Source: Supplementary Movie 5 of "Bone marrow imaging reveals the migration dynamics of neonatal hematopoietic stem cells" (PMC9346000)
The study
The authors image blood stem cells inside the tibia of living, anaesthetised adult and newborn mice. A long-wavelength (1070 nm) two-photon laser reaches the marrow through exposed but undrilled bone. They use Hlf-tdTomato knock-in mice, in which the red protein tdTomato is made under control of the stem cell marker gene Hlf. In each imaged volume, the two brightest tdTomato cells are treated as stem cells (tdTomato-high) and dimmer ones as tdTomato-low cells.

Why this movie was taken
It belongs to the newborn part of the study, in which blood vessels were labelled so that the position of tdTomato cells relative to them could be judged. It shows the tibial bone marrow of a postnatal day 2 mouse. Red: tdTomato. Blue: Qtracker 655, a dye injected into a vein just before imaging to mark blood vessels. Single panel; time-lapse Z-stack, one stack every 4.5 min for a stated 1.5 h. Time-lapse images were registered to correct specimen drift. No clock or scale bar is visible in the two frames checked; the study's fields are about 600 × 600 µm.

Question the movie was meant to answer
Where are the tdTomato cells relative to the labelled vessels, and does the position of each cell change or stay the same over time?

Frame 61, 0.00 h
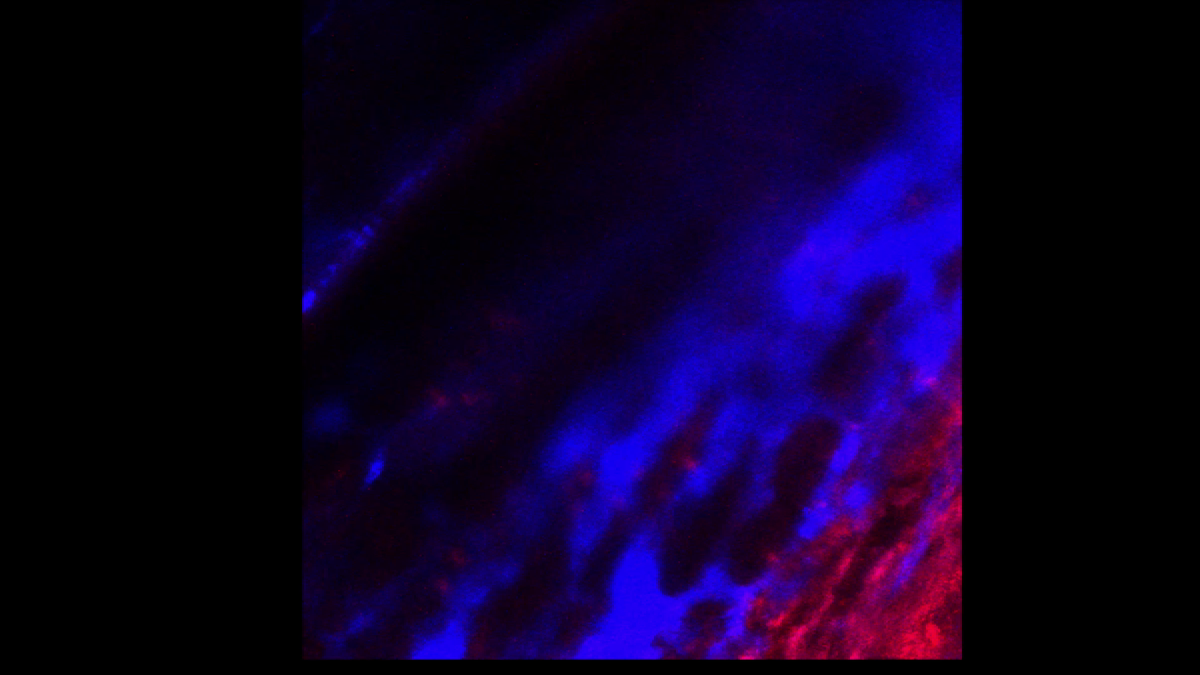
The newborn tibia is only just becoming a blood-forming organ: in mice, stem cells are known to move from the fetal liver into the marrow around birth, arriving through the blood. They enter across sinusoids, wide, thin-walled vessels with slow flow, and their later upkeep depends partly on signals such as CXCL12 and stem cell factor from endothelial and perivascular stromal cells. Hlf-driven tdTomato marks stem cells and some early progenitors, while Qtracker 655 fills the blood plasma. The experiment asks whether the tdTomato cells sit beside vessels, and whether they hold those positions or move over 1.5 h.

At this moment the marrow is richly perfused. Qtracker fills broad, merging channels, probably sinusoids, that run between elongated unlabelled pillars. These pillars could be young trabeculae or cords of blood-forming tissue; the dye cannot tell them apart. A few small, dim tdTomato-channel spots are scattered through the marrow, and one lies in a gap directly against a vessel edge. None can be called a stem cell from this frame alone. The strong, streaked signal along one flank follows fibres rather than round cells, so it is probably autofluorescent bone or connective tissue. No movement can be judged yet.

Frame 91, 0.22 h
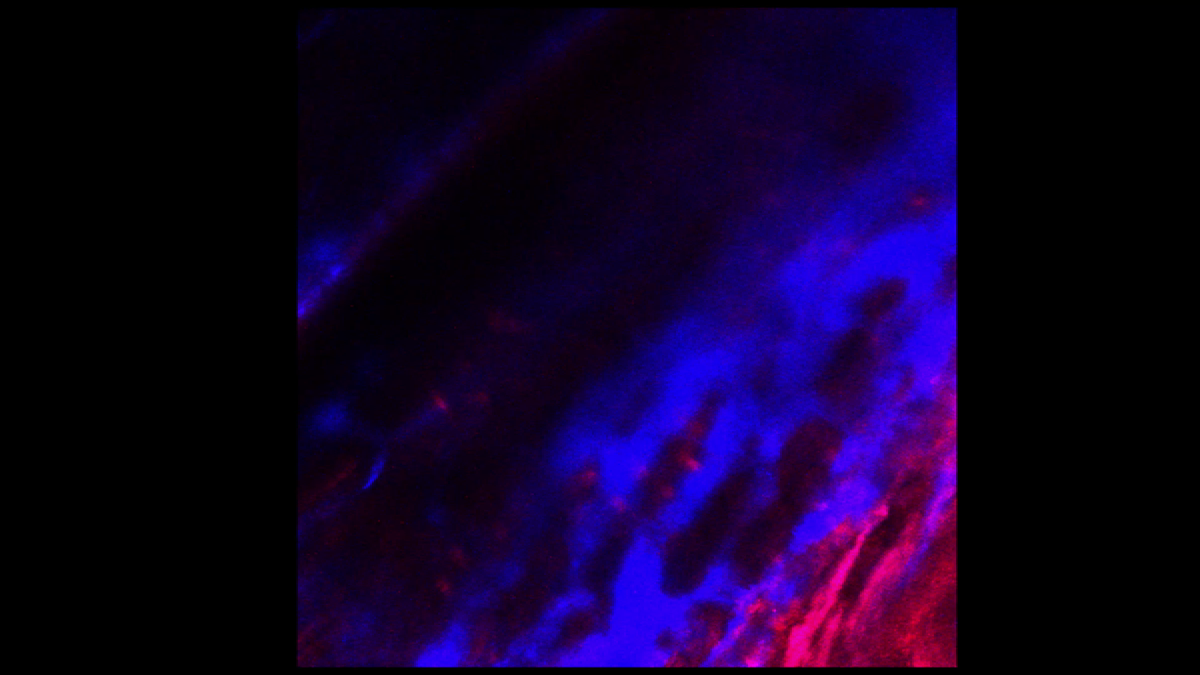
The tdTomato-positive spots that can be followed appear to be lodged in the marrow rather than travelling through it. The one in the gap against a sinusoid edge keeps its place beside that vessel for about 13 min, as do the clearest spot deeper in the marrow and a pair farther along the shaft. Each shifts by less than roughly a cell width. A cell carried in blood would be gone within seconds, and migrating leukocytes typically cover several micrometres a minute, so these cells are probably held by adhesion to stroma or endothelium, perhaps through integrins and CXCL12–CXCR4 signalling, neither of which is tested here.

A few more faint spots now show along the same vessel-lined pillar. The fibres and Qtracker-filled vessel outlines changed together, suggesting a slightly different depth, so these spots need not be new arrivals. Qtracker still fills the broad channels, and nothing indicates vessel remodelling.

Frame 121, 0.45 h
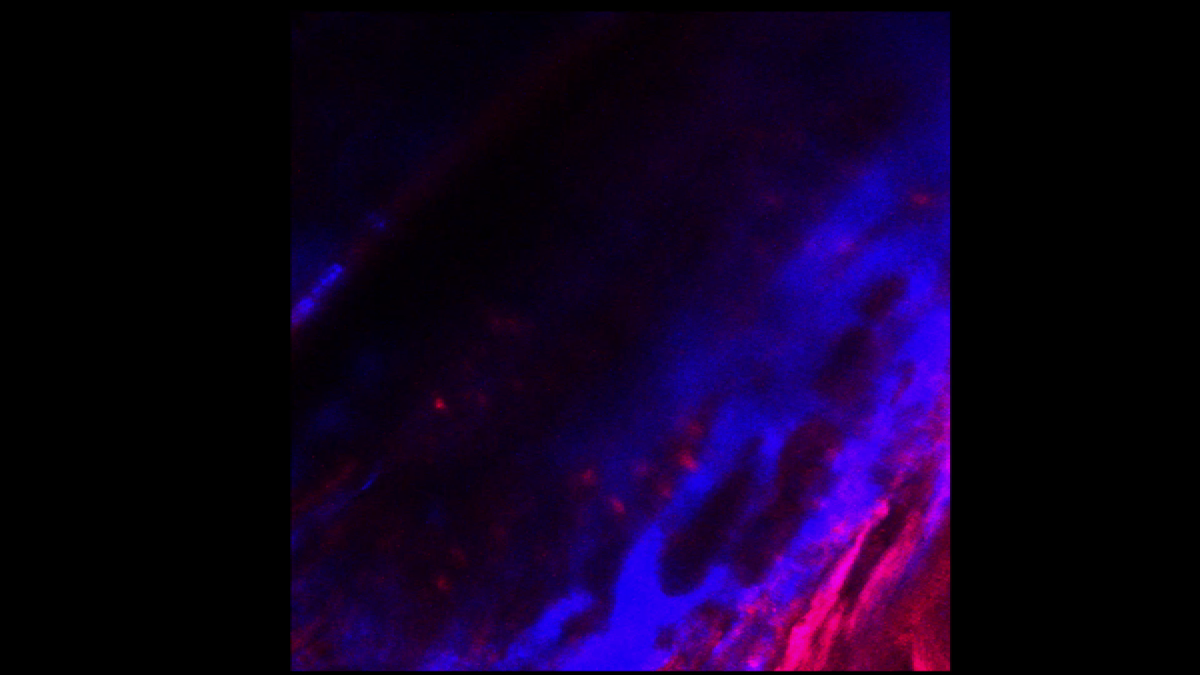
The tdTomato-positive cells still hold their places. About 14 min on, the cell against the sinusoid edge, its neighbours along the same pillar, the clearest cell deeper in the marrow and the one near the far end of the shaft each lie within roughly a cell width of where they were. The faint spots noted earlier persist, so they are probably resident too, though autofluorescent stromal cells would also stay put. Several sit inside the unlabelled pillar, which makes a cord of blood-forming tissue between sinusoids more likely there than solid bone.

Qtracker leaves the marrow interior first: its signal there falls by almost half and in the sinusoid beside the cells by about a quarter, while the broad stem of the forked sinusoid and the channels near the fibrous flank look undimmed. The stem already fills the display range, so an equal loss there would not show, and even clearance of dye from plasma could look uneven. A depth shift is a weaker explanation, because the cells stay in focus at nearly the same level; locally reduced flow cannot be excluded. The cells do not move as the signal fades, so apparent loss of vessel contact is not evidence that they left their niche.

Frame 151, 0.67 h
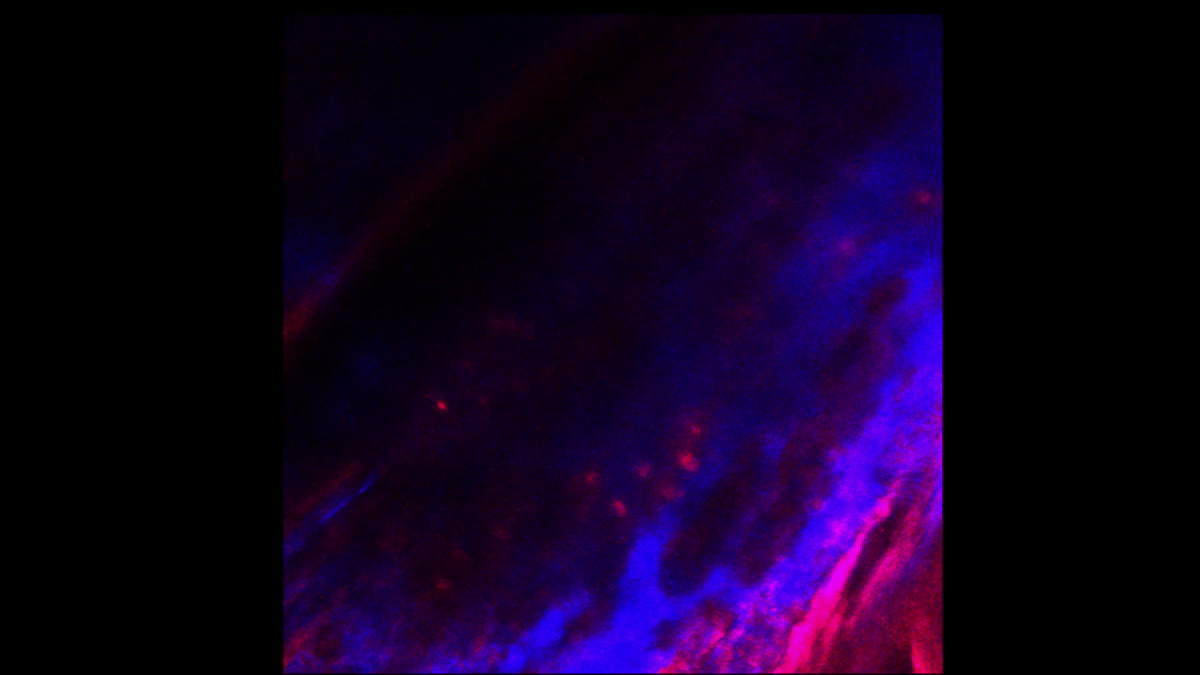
The resident tdTomato-positive cells stay put while something small appears to pass them along the sinusoid. A faint spot shows at 0.53 h just beyond the upper end of the cluster and is gone by the next stack. At 0.60 h a thin streak, about 25 µm long, reaches from the brightest cluster cell across the sinusoid, and by 0.67 h it too is gone and a small bump lies beside the next cell along. Each signal lasts one stack and they line up in order along the vessel, so one cell moving past is plausible. The first step would need nearly 20 µm/min, fast for a crawling leukocyte, and the streak could instead be a brief protrusion. The cluster itself and the solitary cell deeper in the marrow shift by well under a cell width, which fits firm retention or simply low motility.

Qtracker in the sinusoid beside the cluster falls by nearly half, and the forked stem, until now at the display limit, starts to fade. Channels near the fibrous flank brighten slightly. A small vessel along the opposite margin goes dark almost in one step, at 0.60 h, so gradual depth drift does not explain it; a local change in level or flow might.

Even the larger unlabelled pillars are probably marrow cords: a depth stack of this same field shows no clear bone-like fibre signal in them at about the level of the cells, although such fibres lie within roughly 20 µm in depth.

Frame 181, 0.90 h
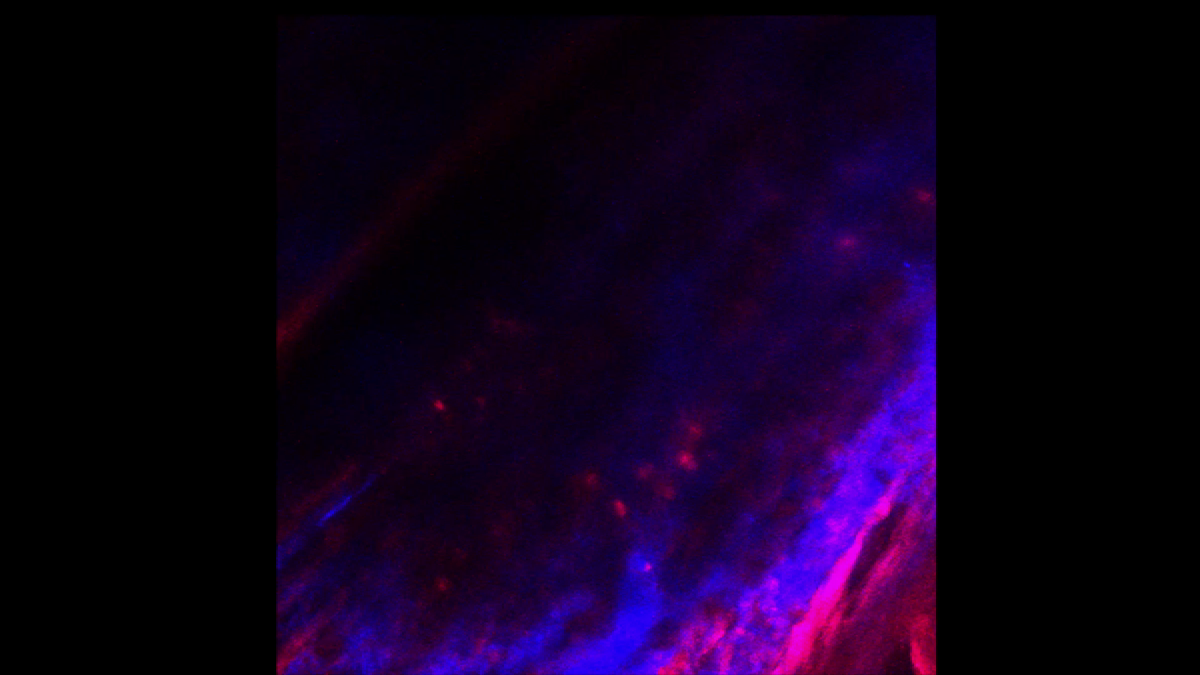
A small, bright cell now moves along the sinusoid while its neighbours stay anchored. It appears at the tip of the forked sinusoid at 0.75 h, then shifts about 33 µm along the vessel toward its base in 9 min, near 3.7 µm/min if the field is 600 µm wide. That is far too slow for free-flowing blood but lies within the 1.5–10 µm/min reported for monocytes crawling on endothelium in other organs (PMC8485030), so it is probably crawling inside or just outside the wall. It first appears about 40 µm beyond the bump seen beside the cluster one stack earlier, so the brief signals that passed the cluster may be the same cell on its way.

At its brightest it outshines every resident cell in the tdTomato channel, yet it also stands out in the Qtracker channel, relatively more than they do. It could therefore be a dye-carrying or autofluorescent myeloid cell rather than a bright stem cell. The cluster beside the vessel and the solitary deeper cell keep their positions and focus, so neither sideways tissue motion nor depth drift explains this displacement, and retention is not universal.

The sinusoid's side arm and tip, previously bright, now fade, while channels near the fibrous flank persist. Dye loss is thus reaching the forked sinusoid, with nothing to show that the vessel itself regresses.

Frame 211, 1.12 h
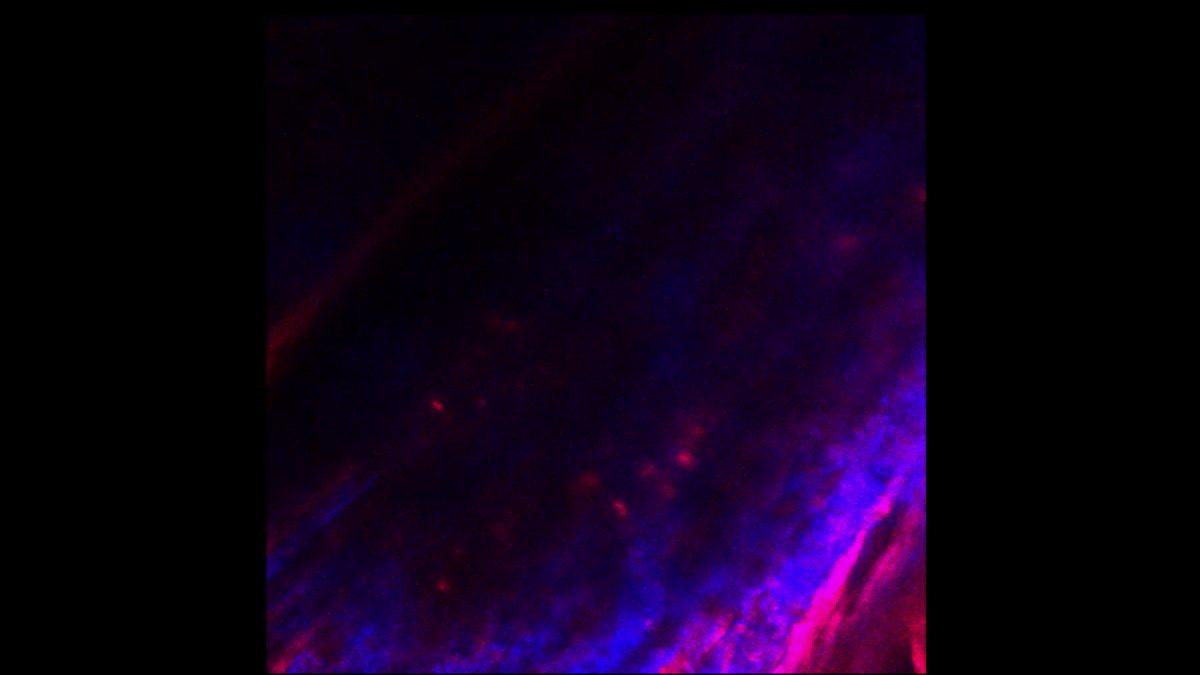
The marrow keeps most of its tdTomato-positive cells anchored while the dye beside them fades. The cluster next to the forked sinusoid and the solitary deeper cell keep their spacing for another 13 min or so, so the retained majority has now held for over an hour.

The mobile cell is missing from the sinusoid at 0.98 h. At 1.05 h a similar small spot, absent until then, shows near the vessel's base about 48 µm farther along, and it stays within a cell width of there at 1.12 h. If it is the same cell, it covered that distance at roughly 5 µm/min and then paused, which is plausible for a leukocyte. Like the crawler, it stands out in the Qtracker channel as well as the tdTomato channel, which favours one cell. The gap in the track means a second cell could still have come into view.

Qtracker now drops by about a third in the sinusoid stem and recedes along part of the flank channel, while the cluster cells stay in focus at nearly the same depth. Depth drift therefore explains little of the loss beside them; dye leaving the plasma is the simplest cause, and reduced local perfusion could add to it.

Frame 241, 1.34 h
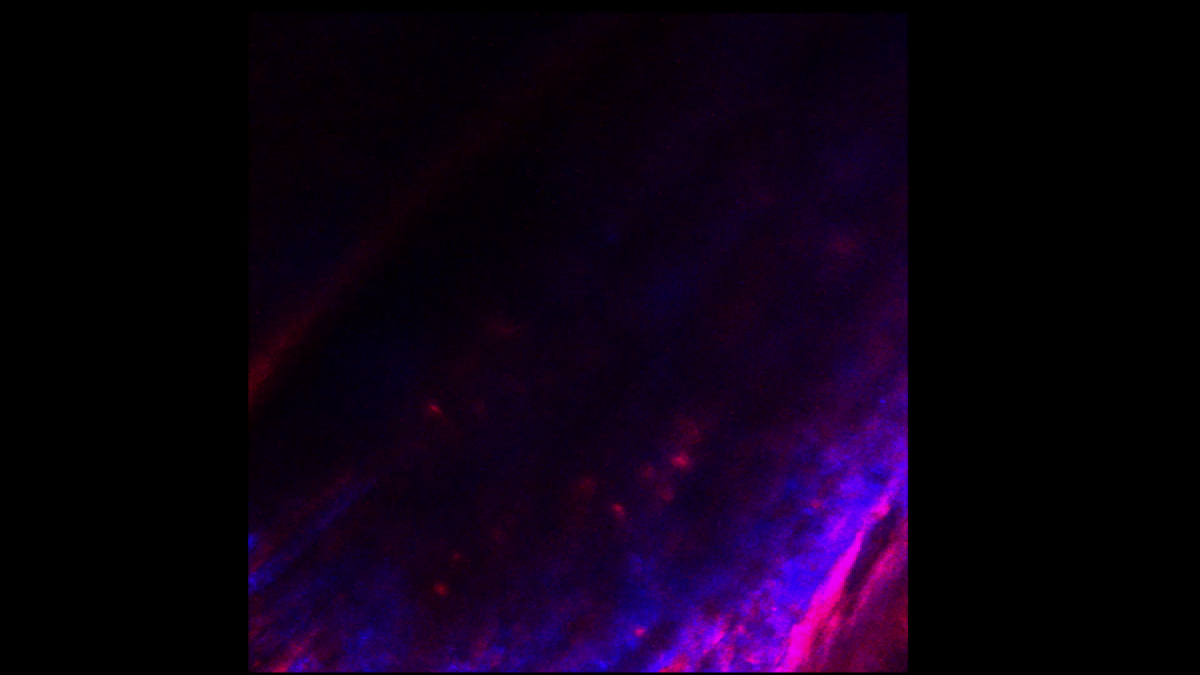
The marrow still retains nearly all its tdTomato-positive cells after about 80 min. The cluster beside the fading sinusoid keeps its arrangement to within a cell width, as do the solitary deeper cell and the one along the lower pillar. Stable adhesion or low motility both remain possible. The cell at the far margin leaves only because the registered field shifts, so its loss says nothing about egress.

The small spot near the sinusoid's base becomes clearer but moves by only about a cell width in 13 min. If it is the earlier crawler, it has nearly stopped, perhaps by adhering there; a separate resident cell is equally possible.

Qtracker is now nearly gone from the sinusoid stem and patchier in the flank channel. The deeper tdTomato cell, the cluster's upper member and the opposite cortex also dim, so depth drift or weaker signal probably contributes alongside dye clearance. Dye contrast can no longer judge vessel contact reliably, although the cells' positions relative to one another remain stable.

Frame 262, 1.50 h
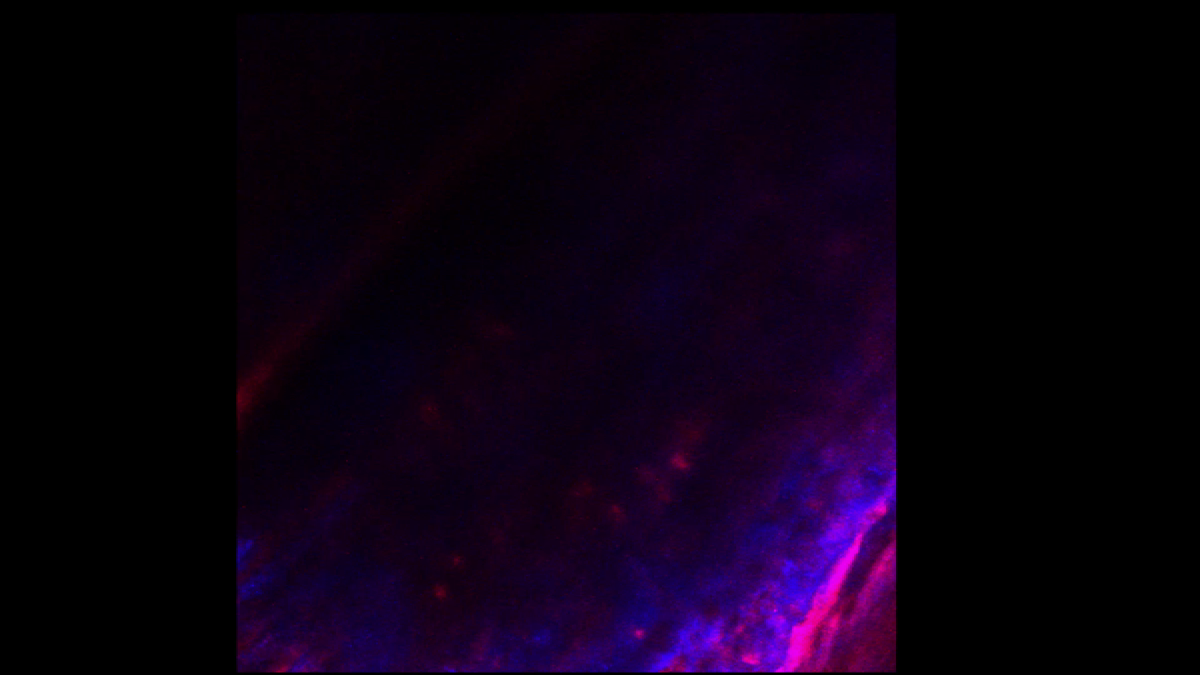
The newborn marrow ends the recording with its tdTomato-positive cells still in place. Over these last 10 min the cluster beside the former sinusoid, the pair along the lower pillar and the small spot closest to the flank channel all shift by less than a cell width, and no new crawling is visible. The possible crawler therefore gives no sign of moving again.

The solitary deeper cell and some cluster members blur and dim, mostly in the last step, while the lower pair stays about as clear. tdTomato is a long-lived protein, so switching off Hlf could not dim cells this fast. Qtracker weakens in the flank channel and small vessels at the same time, and the registered field shifts again, so a tilt or depth drift probably contributes, with dye clearance added.

Over 1.5 h, most cells keep stable positions, several first seen beside sinusoids. That fits local retention, but does not show that vessels hold them, nor which are stem cells.

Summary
The newborn tibia holds most of its Hlf-tdTomato cells in place in perfused marrow that is known, from other work, to be still receiving stem cells from the liver around birth (PMC9477881). At 0.00 h Qtracker fills broad channels, probably sinusoids, around unlabelled pillars, and a few dim tdTomato spots lie among them. By 0.45 h about six cells are clear along one vessel-lined pillar, with a solitary cell deeper in the marrow and a pair farther along the shaft. These keep their arrangement to within roughly a cell width through 1.12 h, as would be expected if adhesion or low motility retains them. From 0.53 to 0.67 h brief signals pass the cluster along the sinusoid. From 0.75 to 0.90 h one small bright cell crawls down the forked sinusoid, and a similar spot near the vessel's base stays nearly still from 1.05 h to the end. Qtracker fades first from the interior, then visibly from the forked sinusoid, and last from the flank channel. The order is partly a display effect, because the brightest vessels are saturated early. Dye leaving the plasma is the main likely cause: when the flank returns near the end to the depth it had at about 0.60 h, the sinusoid stem has only about a third of its earlier signal. By 1.50 h several cells have dimmed or blurred as the focus shifts, but those still visible have not left their places.

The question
The movie answers it partly. Stability is the clearer half: the pillar cluster, the solitary cell and the lower pair hold their positions at 0.45, 0.90 and 1.12 h, and still do so, more faintly, at 1.50 h. One crawling cell is the exception. Position relative to vessels is best judged at 0.00–0.45 h, when one cluster member lies directly against a sinusoid edge and others sit within a few cell widths of it. The solitary cell has no clearly labelled vessel beside it, although weak signal could hide one. From 0.90 h the dye is too faint to judge most contacts. Stem cells cannot be told apart from tdTomato-low or autofluorescent cells by eye.

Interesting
About six tdTomato cells gather within roughly 100 µm along one pillar, while the larger pillars contain no clear tdTomato cell at this level. They could share a niche or descend from one founder. The grouping is clear in this field, but its cause is unknown. Multicolour lineage labelling, CXCL12 staining and comparison with random positions would test this.

One small cell crawls along a sinusoid at about 3.7 µm/min and may then stop. If the earlier brief signals are the same cell, it travelled some 240 µm past the anchored cluster in about half an hour. It also stands out in the Qtracker channel, so it could be a dye-carrying patrolling myeloid cell; a newly arrived progenitor settling remains possible, since another newborn recording in this study shows a bright tdTomato cell migrating in a bone cavity. Confidence is moderate that it moves and low for its identity, because the track has gaps. Faster imaging with endothelial and myeloid markers, and CXCR4 blockade, would help.

While the sinusoid beside the cluster loses more than four-fifths of its Qtracker signal after 0.22 h, the neighbouring unlabelled pillar gains about half over its starting level by 0.67 h and keeps it, and the flank channel nearly doubles by 0.83 h before fading. Dye may leak from newborn sinusoids or be taken up by endothelial cells or macrophages, although the flank also shifts by about 20 µm in depth over the first hour and its glare could spread. Confidence is low. Fixed sections stained for both cell types, plus a second plasma dye injected late, would separate leak and uptake from perfusion.

